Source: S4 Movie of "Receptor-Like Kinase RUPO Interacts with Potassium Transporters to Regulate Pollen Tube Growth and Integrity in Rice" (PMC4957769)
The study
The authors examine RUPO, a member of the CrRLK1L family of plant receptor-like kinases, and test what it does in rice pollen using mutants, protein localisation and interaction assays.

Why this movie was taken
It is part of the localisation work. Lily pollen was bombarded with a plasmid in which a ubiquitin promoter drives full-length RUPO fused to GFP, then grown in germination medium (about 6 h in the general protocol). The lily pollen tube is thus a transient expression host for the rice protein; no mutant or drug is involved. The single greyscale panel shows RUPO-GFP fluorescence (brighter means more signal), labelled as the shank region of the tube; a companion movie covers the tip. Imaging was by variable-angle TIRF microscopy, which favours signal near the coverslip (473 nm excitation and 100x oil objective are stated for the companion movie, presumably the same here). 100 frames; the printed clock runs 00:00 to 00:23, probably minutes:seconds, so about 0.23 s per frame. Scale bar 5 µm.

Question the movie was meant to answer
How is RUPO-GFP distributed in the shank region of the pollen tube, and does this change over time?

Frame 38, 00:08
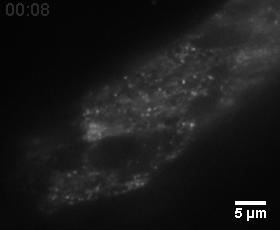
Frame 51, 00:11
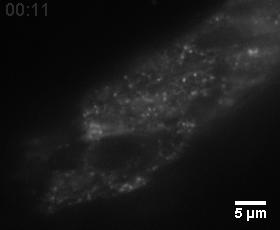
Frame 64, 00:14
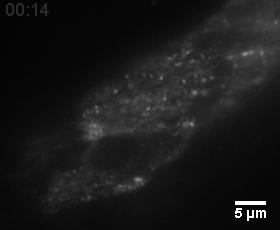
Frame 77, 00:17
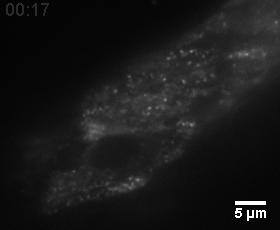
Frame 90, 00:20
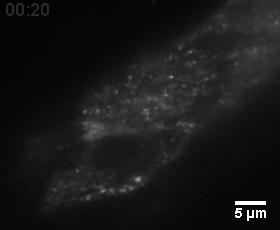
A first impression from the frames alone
The distal strand may be one side of a hairpin or loop around an organelle-sized domain, not an isolated straight track. Seen: around 00:14 to 00:17 the beaded strand hooks sharply at its far end. In the clearest frames (about 63 to 71) a fainter curve runs on from the hook, turns down and meets a weak line running back several µm below, roughly outlining a grey domain. The notes describe only a line. Inference: RUPO-GFP carriers could turn around at the hook, or the signal could decorate the edge of a large organelle, an ER loop or a folded tubular membrane. A local turnaround would also offer another explanation for opposite transport senses in one shank. The return side is faint and may be out-of-focus cytoplasm.

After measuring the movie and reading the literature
A glowing strand bends sharply, then stalls
In one lily pollen tube carrying a glowing rice receptor, bright material streams along a strand to a sharp bend and stops there; the faint line that seemed to complete a loop was already there, does not move, and nothing was seen to travel round it.

The hook is real; the hairpin is not shown. Everything rests on one strand in one tube, with no marker for actin, ER or vacuole, and the test the hairpin needs came out against it: 0 of 2 bright fronts is seen to pass the hook.

The first reader saw a beaded RUPO-GFP strand hooked at its far end, with a fainter line returning below. The strand is built by movement. A bright patch appears near frame 40 and its front runs outward at about 0.68 µm/s; a line filter favours outward motion clearly, 4.51 against 2.47 inward and 2.88 static. This front lights the hook, which rises from nothing to 16 grey levels in frames 61-70 and fades by the end. A second front after frame 78 reaches only the start of the bend before the movie ends. The field does not drift.

Whether material truly rounds the corner is less certain. The brightest spot shifts about 1 µm round it, but mostly in one step, and the filter cannot separate outward movement (4.54) from static lighting (4.46) there.

The lower line is as clear in frames 1-30, before the strand lit up, as for most of the movie. It shows no net velocity and lies 0.5-0.8 µm inside the tube's edge. A faint curved rim joins it to the hook in frames 63-71. Rim and return brighten with the hook, which keeps a physical link possible, but 27% of comparable arcs do as well in some window. Rim onsets are unordered and the weak shift runs towards the hook. A synthetic carrier sent round the rim was recovered in 8 of 8 trials at 8 levels or brighter and 2 of 8 at 5, so bright carriers did not pass; dim or deep ones might have.

The simplest account is a bent track beside a domain about 5 µm across, with signal stalling at the bend. That the track is actin, what the domain is, and why signal stalls are untested. The grey interior argues mildly against a vacuole. Opposite transport on this strand was not found.

The tip movie shows no such hook but would hide one. The source paper reports RUPO-GFP in plasma membrane and vesicles, and moving foci, not the bend. Circular actin bundles that turn mitochondria are published in root hairs, and that paper cites them in Lilium davidii pollen tubes, this host. What is left is one weak further example.

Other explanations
1. True hairpin: carriers turn on a circular actin bundle. FOR: curved rim; turnaround on circular F-actin is published. AGAINST: 0 of 2 fronts pass the hook; rim static 3.35 beats outward 2.38; shift has the wrong sign; onsets unordered. Still open for carriers dimmer than about 8 levels or below the illuminated layer. About 12%.
2. Outline of one large organelle, vacuole or ER loop carrying RUPO-GFP. FOR: rounded contour; rim and return brighten together; RUPO overlaps the ER marker in fractions (Fig 4L). AGAINST: grey interior, 50-53 against 42-45 outside the rim. No marker. About 18%.
3. Drift, focus jump or compression makes the hook. AGAINST: it lasts many frames while the field does not drift. Under 5% for the hook; about 25% that the faint rim alone is background or compression.
4. Fixed spots at the bend lighting in turn, with no movement round it: not excluded by a check. This is a variant of the best explanation.
5. A folded tubule rather than beads on a track: looks beaded in single frames, resolution cannot exclude it; not scored.

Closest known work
PMC3953408 (opened by passages), nearest: circular F-actin bundles in Arabidopsis root hairs carry mitochondria round a turn (19 on the loop in 16 s, 11 reversing on straight cables, 12 with no obvious bundle). It cites Li et al. Planta 2001, 'Circular F-actin bundles and a G-actin gradient in pollen and pollen tubes of Lilium davidii' (citation seen only), the same species as this host. Same: tip-growing cell, curved path. Differs: actin labelled and complete turns counted there; here no marker, 0 complete turns, receptor-kinase cargo. What is left as new: one example of RUPO-GFP signal on a bent strand, labelled shank.
PMC6321563 (passages): review; shank bundles longitudinal, organelles reverse near the subapical fringe. Differs: no shank hairpin in the passages read.
PMC4844360 (passages): reverse-fountain streaming and endocytosis in the shank. Differs: no hook.

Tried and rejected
Hairpin by kymograph, onset order, lagged correlation and moving-line filter with injected carriers: no passage past the hook; the filter finds the strand front and injected carriers of 8 levels or more. Measurements against my own reading: corner motion outward 4.54 against static 4.46; return line outward ties static, 2.35 and 2.38; rim brightening is rare in its window, 2.5%, though 27% in any window; return brightens with the hook. Two-way transport on this strand: no inward line above static (2.47 against 2.88); proximal stretch too weak to judge (r 0.18). Drift, duplicates and keyframe jumps rejected as causes of the hook.

